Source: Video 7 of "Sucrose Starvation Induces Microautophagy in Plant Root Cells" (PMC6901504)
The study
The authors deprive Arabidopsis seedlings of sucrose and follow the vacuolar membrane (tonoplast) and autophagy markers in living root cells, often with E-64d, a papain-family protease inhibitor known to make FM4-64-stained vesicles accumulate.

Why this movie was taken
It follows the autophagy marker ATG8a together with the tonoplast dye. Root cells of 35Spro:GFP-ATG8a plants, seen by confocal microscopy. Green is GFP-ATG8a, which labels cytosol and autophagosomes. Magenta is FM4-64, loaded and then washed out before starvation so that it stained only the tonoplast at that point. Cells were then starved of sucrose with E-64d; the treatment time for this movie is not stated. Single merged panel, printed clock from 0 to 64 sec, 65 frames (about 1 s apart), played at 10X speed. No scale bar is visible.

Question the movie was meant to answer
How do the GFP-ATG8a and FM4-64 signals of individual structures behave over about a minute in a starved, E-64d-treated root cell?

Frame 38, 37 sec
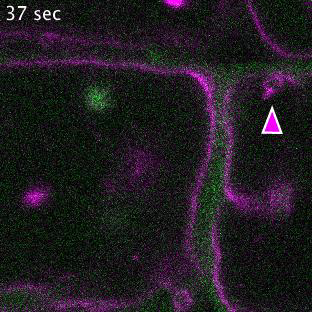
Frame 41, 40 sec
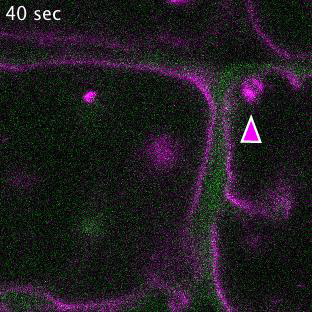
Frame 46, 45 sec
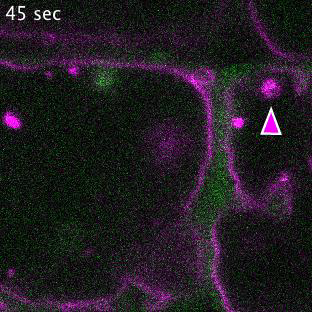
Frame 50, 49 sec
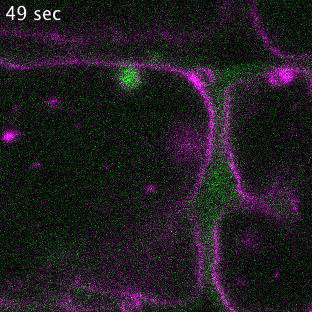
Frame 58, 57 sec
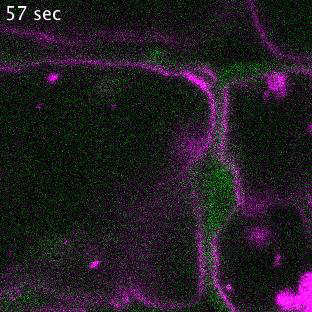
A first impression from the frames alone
A parcel loses its ATG8a core within about one second, but its membrane survives as a hollow vesicle. Frames: the ATG8a core sits inside an FM4-64 rim through 36 sec. It is at background at 37 sec, while a crumpled membrane remains in focus. A dark-centred ring is seen again from 38 sec, and ATG8a never returns while this vesicle is in focus. Knowledge: GFP dims in acid, and E-64d slows cysteine proteolysis. Inference: a sudden breach followed by resealing, or abrupt acid entry, fits better than gradual digestion. A one-second all-or-none step would suggest that membrane permeability controls when cargo is exposed. Caution: the core was only modestly bright beforehand, and this is one event.

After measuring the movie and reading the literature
Engulfed parcel goes dark in one second
In one starved root cell, one membrane-wrapped parcel lost its green autophagy signal between two frames one second apart while a membrane ring stayed in focus at that spot, but whether it was the same membrane, and why the green went out, is untested.

What cannot be tested comes first. The film is one optical plane at one frame per second, with no pH-insensitive tag. It cannot prove that the vesicle before and after the event is the same one, nor distinguish acid entry from escape of the protein, nor show resealing. The case is one vesicle, with no clean repeat in the one comparable film.

Autophagosomes in these starved root cells are wrapped by tonoplast and carried into the vacuole. In this parcel the green ATG8a core was steady for 8 s at 60.6 +/- 5.5 units above background, fell to 9.9 in the next frame, and averaged 7.9 over eleven frames from the step. Cytosolic GFP did not change and no frame was spliced. Another parcel that left focus also darkened in a second, but it broadened and its rim faded with it. Here an FM4-64 ring stayed in focus. So the first reader's observation is right.

Its explanation is only partly supported. At the step the outline crumpled and a bright FM4-64 lobe appeared. I then asked whether the membrane signal was conserved. It was not: FM4-64 summed over the site rose from 29,200 to 41,900 at the step and to 69,700 six frames later. That favours extra membrane arriving, or a change in dye brightness, and weakens a plain breach. Supplementary Figure 10 also shows a parcel absent for one frame and back the next, so parcels can leave the plane that fast. On the other side, no bright body was detected near the site in the three frames before, the ring at the first dark frame had nearly its earlier brightness, and no blurred green remained. I put sudden permeability at about 50% and swap or collision at about 35%. Gradual digestion is unlikely, although the parcel had dimmed and only partly recovered earlier.

In Movie 6 a parcel's fading is ambiguous because its rim fades too. In Movie 2 Venus-VAM3 is lost while an FM4-64 body remains, but a Venus-positive remnant stays at the tonoplast, which fits the authors' view of membrane separation; I no longer count it as support.

The source paper already states that GFP-ATG8a sometimes vanishes leaving FM4-64, and supplied this film to show it. Phospholipases that open plant autophagic bodies are also published. What remains new is small: the timing, the crumpling and the FM4-64 rise in one vesicle. A fast z-stack with an acid-stable partner tag, with and without concanamycin A, would decide between the two leading readings.

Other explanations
1. Swap or collision, about 35%: the GFP parcel leaves the plane as an ATG8a-free, FM4-64-bright E-64d vesicle arrives, or such a vesicle strikes it. For: the lobe appears at that frame and summed FM4-64 more than doubles, as added membrane would give; parcels can leave the plane within one second; a faint FM4-64 spot lies at the lower right at frame 37. Against: rim continuous in size and roughly in place; no bright body near the site was detected at frames 35-37; no defocused green halo remains. A mixed case, where a collision triggers opening, is not excluded.
2. Inner autophagosome lost, shell left behind, about 10%. For: crumpling and lobe. Against: the lobe carries no green above its surroundings (34-38).
3. Gradual digestion, under 5%. Against: flat, then one-interval loss. For: earlier, partly unrecovered dimming at frames 26-29.
4. Bleaching, display scaling, splice, or defocus of the whole object, under 3%.

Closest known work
Nearest: PMC6901504 (source, opened): reports the same event qualitatively. Left as new: only the one-interval timing, the crumpling and lobe, and the FM4-64 rise, in one vesicle.
PMC13377104 (opened by keyword passages): Arabidopsis phospholipases LCAT3 and LCAT4 disrupt autophagic-body membranes, so membrane opening as a controlled step is already proposed. Differs: genetics and reconstitution; no one-second loss with a surviving membrane in the passages read.
PMC11542923 (opened by keyword passages): live imaging of the tonoplast engulfing and releasing a Rubisco-containing body; no sudden loss of cargo signal in the passages read.
PMC7139740 (review, opened by passages): autophagic-body degradation is rapid and poorly described in plants.
PMC12602120 (protocol, opened by passages): no matching event found.
PMC10453639 (abstract only): Atg15 lyses autophagic bodies in yeast.

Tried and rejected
Automatic tracking failed after frame 43. A search for released GFP below the vesicle found no pulse (medians 17-22), but dilution and quenching would hide one and arrowheads contaminate the means, so it is uninformative. The fading parcel in Movie 6 was rejected as a second case. Movie 2 was tried as a parallel and downgraded after seeing Figure 6C. A summed FM4-64 measurement made to test whether the membrane was conserved came out against the simple breach.

